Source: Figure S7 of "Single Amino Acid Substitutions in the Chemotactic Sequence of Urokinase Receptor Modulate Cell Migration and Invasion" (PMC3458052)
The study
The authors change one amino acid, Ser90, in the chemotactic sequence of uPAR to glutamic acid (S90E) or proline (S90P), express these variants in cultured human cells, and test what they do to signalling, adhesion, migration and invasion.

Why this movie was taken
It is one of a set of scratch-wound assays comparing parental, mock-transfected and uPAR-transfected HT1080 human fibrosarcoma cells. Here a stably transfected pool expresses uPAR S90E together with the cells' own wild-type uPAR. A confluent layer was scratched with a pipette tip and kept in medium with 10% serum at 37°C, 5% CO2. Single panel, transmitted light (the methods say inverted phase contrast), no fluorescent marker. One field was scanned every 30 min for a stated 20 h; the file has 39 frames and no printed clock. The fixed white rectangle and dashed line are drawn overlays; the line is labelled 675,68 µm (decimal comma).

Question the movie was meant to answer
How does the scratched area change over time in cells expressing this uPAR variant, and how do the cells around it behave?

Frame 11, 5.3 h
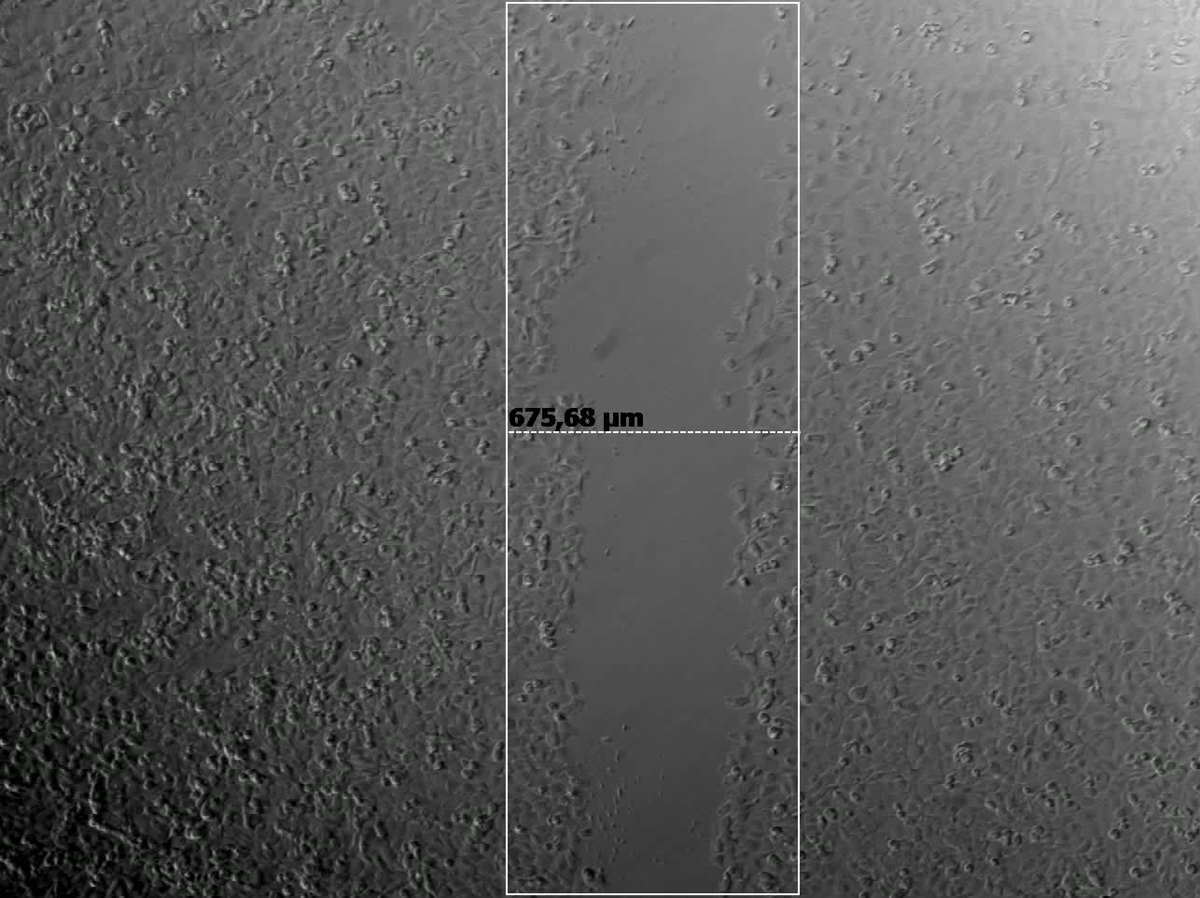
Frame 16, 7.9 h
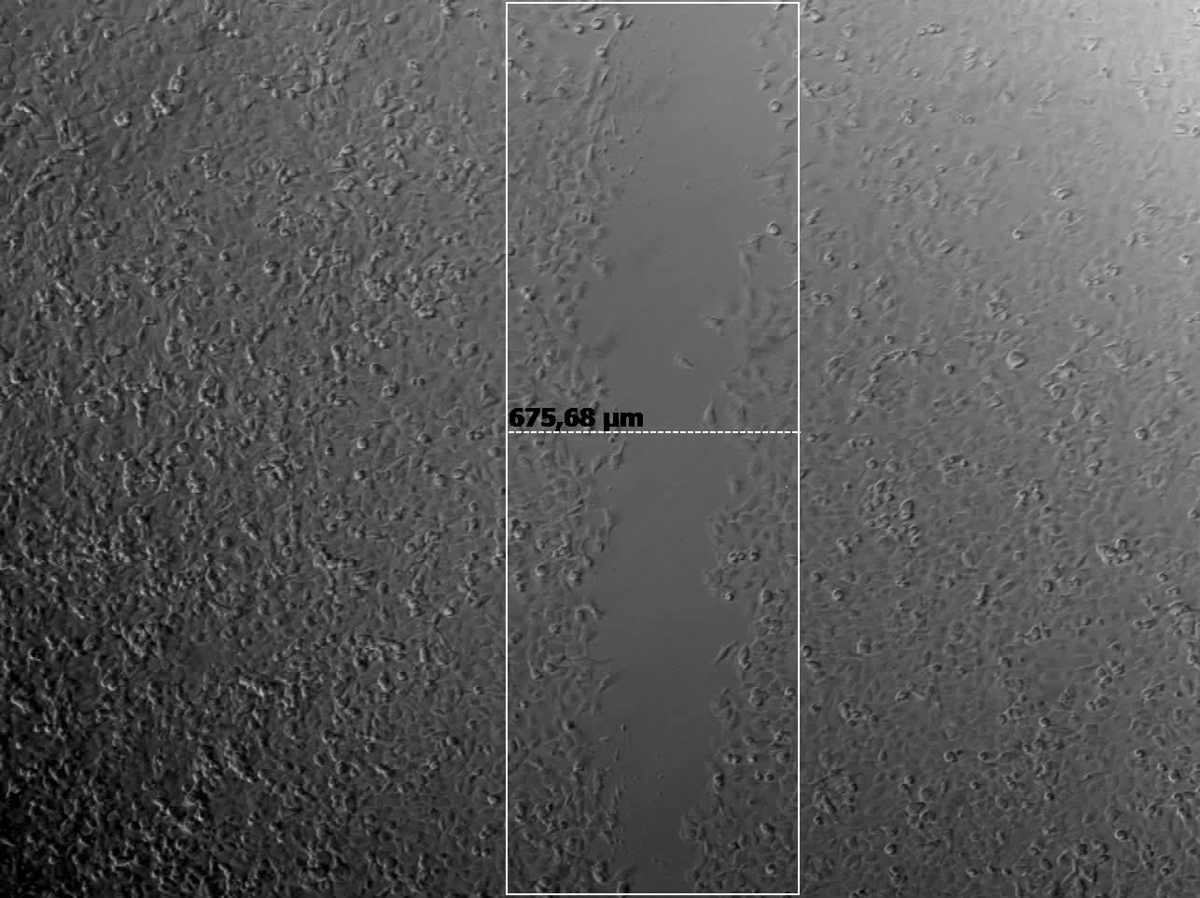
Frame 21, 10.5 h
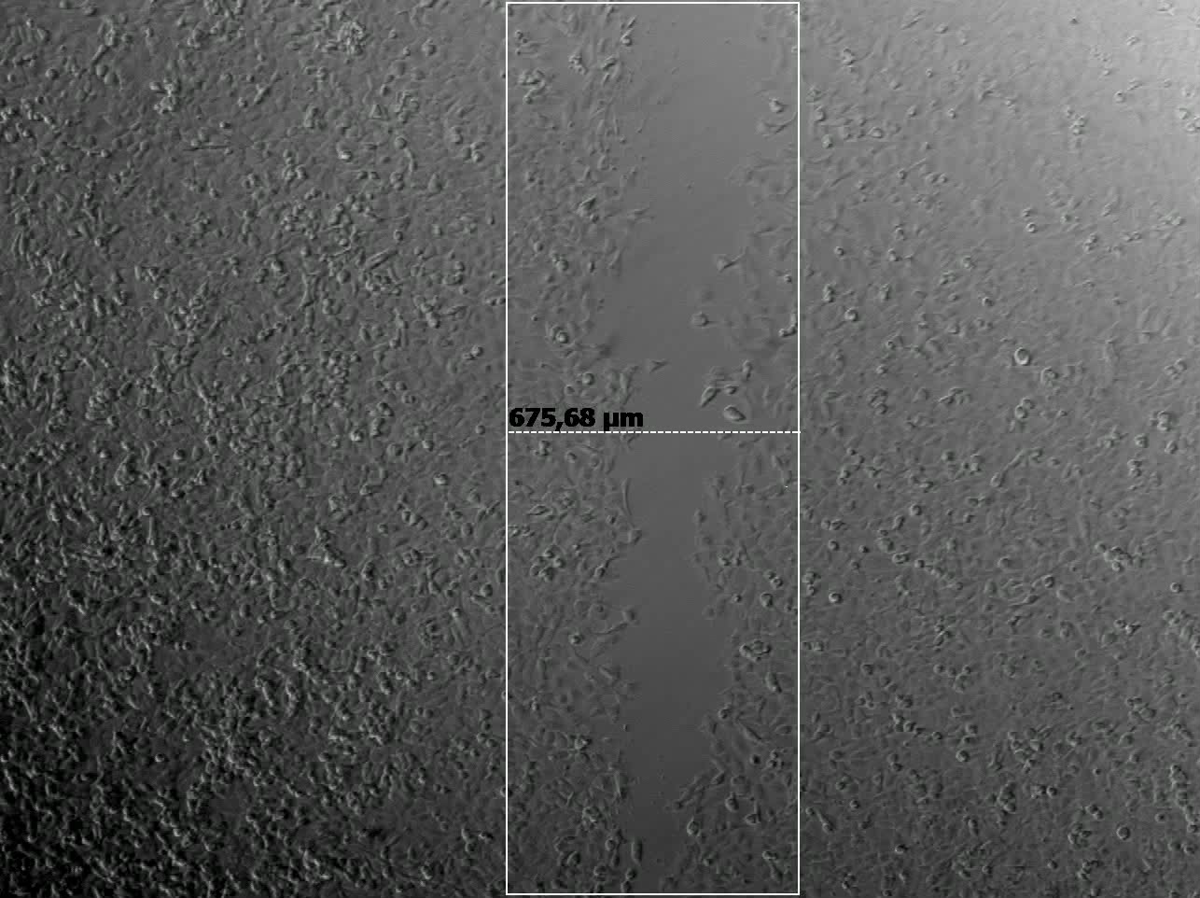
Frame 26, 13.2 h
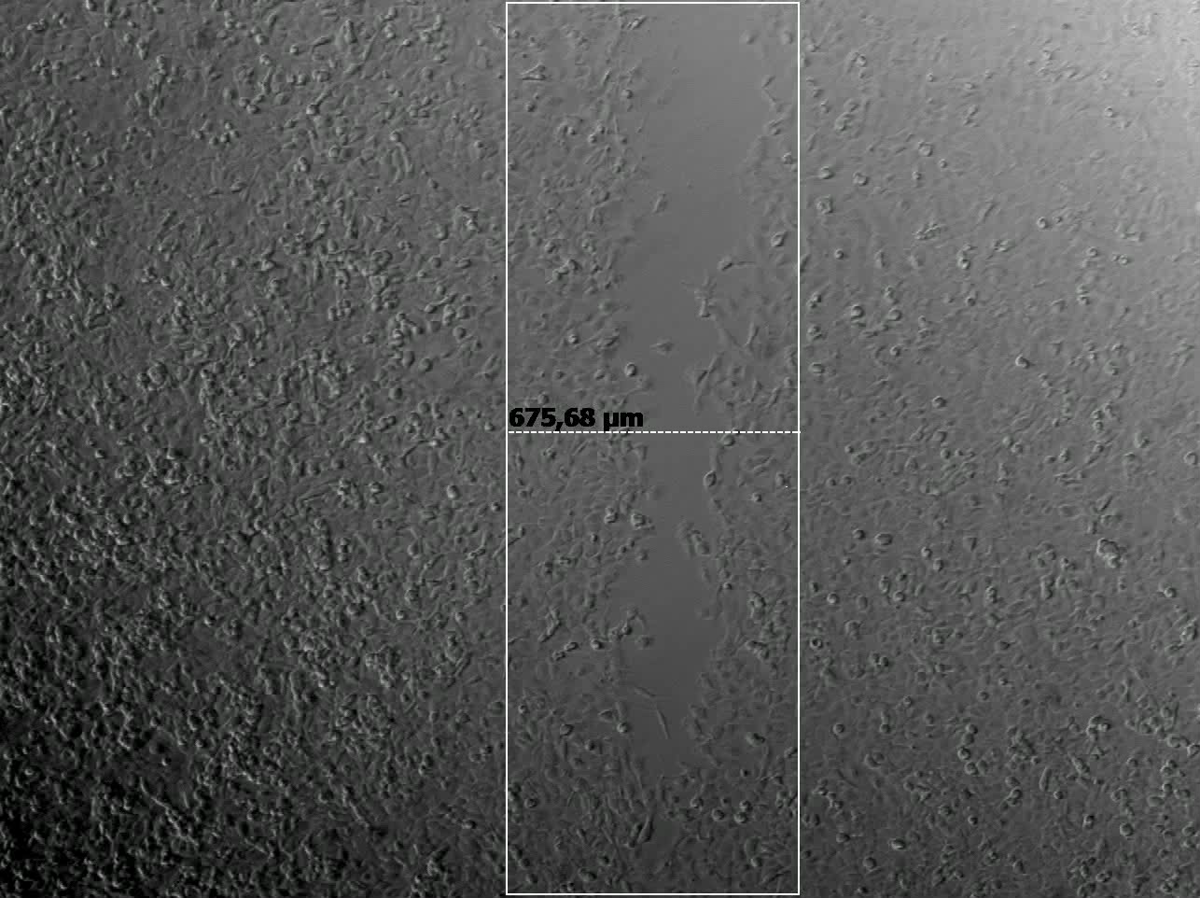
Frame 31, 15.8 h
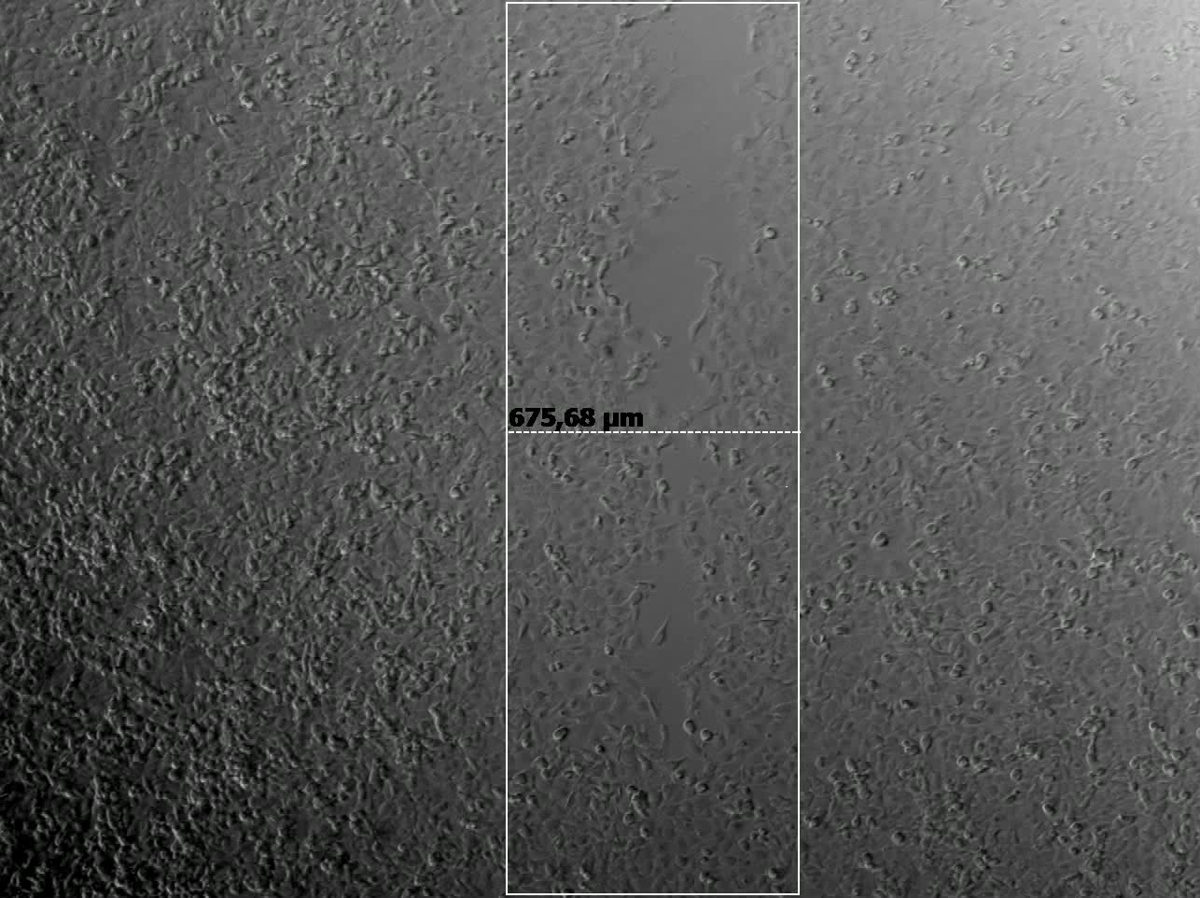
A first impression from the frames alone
S90E cells fall behind late in closure rather than at the start. According to the notes, the S90E wound nearly matches parental and mock cells at 5.3 h, then lags and is still about 5% open at 20 h, when the others have closed. Early entry starts within about 1-1.5 h, so initial protrusion and adhesion look intact. Inference: S90E, expressed over wild-type uPAR, may impair sustained or directed migration more than its start, for example through reduced formyl-peptide-receptor signalling. Each pool has one field with its own starting gap, so this is only a lead.

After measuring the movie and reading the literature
Slow S90E wound mostly reflects one lagging edge
The S90E wound does close more slowly than the other four, as the paper plots, but in this single movie the delay comes from its right edge, which is already slow in the first hours, so a fault that appears only late is not shown.

Two limits come first. There is one S90E wound, and nothing in the file allows a replicate, a reliable density measure or single-cell persistence. Timing can be described; its cause is untested.

The S90E scratch closes more slowly than the others. At 20 h it averages 31 µm, about 6% of its start, while 4 of 4 companion wounds are shut (by eye).

The proposed normal start holds only as an average and only against parental and mock cells. In debris-free strips S90E closes at 43 µm/h over 5.3 h, against 43 and 45; but wild-type uPAR and S90P pools, which carry similar receptor levels, close at 52 and 61. Against those pools S90E is already behind.

Separating the edges explains the average. The upper-right S90E edge moves 18 µm in 2.6 h, against 77-89 µm in the other four movies; 6 of 6 strips fall below the mean of every companion, and by 5.3 h 6 of 6 fall below the slowest parental or mock strip. The order survives a looser threshold. The lower-left edge is ahead of parental and mock in 4 of 4 strips to 8.4 h. At 8.4 h the right edge is 55-66 µm behind these controls and the left 44-50 µm ahead. Stage drift does not account for this, and the stalled edge is visible.

Some measurements point the other way. Lower-left S90E is slower than wild-type uPAR and S90P in 4 of 4 strips by 5.3 h, and lower right is below all four means in 7 of 7 by 2.6 h, which favours uniform slowing. After 8.4 h the left edge loses its lead, and matched-width rates are lower at 150-350 µm, which keeps late slowing possible, although those rates include the slow right edge. The upper right has the sparsest texture but also the weakest contrast, with equal rounded-cell counts, so thin seeding or damage there remains an inference. Seeding density and single-field measurement are published sources of scratch variability.

The paper's Fig. 6C already shows the slower S90E wound, open at 20 h, separating by 4 h and fitted by one line. Its text gives the S90E and S90P closure times in reverse. A related inhibitor study also reports one lower slope.

Verdict: slower closure is seen and published. In 1 of 1 S90E field, the delay relative to parental and mock lies on the right edge and begins early, so selective late impairment through FPR signalling is not supported.

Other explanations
1. Uniform slower S90E migration from time zero, as Fig. 6C plots, about 30%. For: against the similarly expressing wt and S90P pools, S90E is already behind by 5.3 h at lower left (4 of 4 bands), lower right (7 of 7) and upper right (6 of 6); Fig. 6C separates by 4 h; Fig. 6F. Against: lower left is faster than parental and mock, and a uniform defect does not explain the large left/right gap (212 against 127 µm at 8.4 h).
2. Cell-intrinsic late loss of sustained or directed migration (first reader), about 10%. For: at matched gap width S90E equals controls at 450-600 µm (44 against 45 µm/h) and is slower at 250-350 (30 against 36 and 41) and at 150-250 (25 against 34 and 32); at 60-150 it is 23, against 32 parental but 23 mock. From 8.4 to 12.6 h the left edge is no longer faster than controls: upper 43 against mock 47, lower 62 against 61 and 92 µm. Against: the upper-right lag is immediate; matched-width rates pool both edges and so inherit the slow right edge.
3. Segmentation, illumination or debris artefact, about 5%. For: weakest, most uneven contrast; early debris. Against: visible by eye and present at all three thresholds.
Starting width does not explain it (593 against 554 and 551 µm, clean bands). The paper reports equal proliferation.

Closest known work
Nearest: PMC3458052 (source, opened): same movie, slower S90E wound repair with a constant-slope fit; in 293 cells S90E shortens straight distance and raises tortuosity (Fig. 3D-F). Left as new here: only the left/right split in one field, probably a property of this culture.
PMC5721612 (passages opened): same assay in melanoma; RI-3, an inhibitor of uPAR/FPR1 signalling, lowers wound speed 1.7-fold, as one slope. Differs: peptide, other cells.
PMC5430962 (passages opened): HT1080 migration reduced by RERF and RI peptides; Boyden and impedance. Differs: no wound edges.
PMC10514857 (passages opened): scratch width, seeding density and single-field measurement make closure variable. Differs: keratinocytes and fibroblasts.
PMC4208362 (passages opened): short-time leading-edge data alone cannot separate motility from proliferation without care. Differs: 3T3 cells and modelling.
PMC3897705 (search listing only): uPAR, FPR1 and integrins.

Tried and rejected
Two early segmentations counted debris as cells and understated the S90E starting gap; replaced by band fronts, debris-free bands and edge advance. The upper-left edge is unreliable in S90E and in wt uPAR (debris or scratch marks), so lower left carries the left-edge claim. Late rates are survivor-biased because control bands close. Phase correlation for S90P drift was unreliable and not used. The density proxy is confounded by contrast. The loosest threshold was checked to 8.4 h only; a check's later output was cut off. No cell tracking: cells too small, 30-min steps too long. Literature searches found no late-onset S90E wound phenotype.

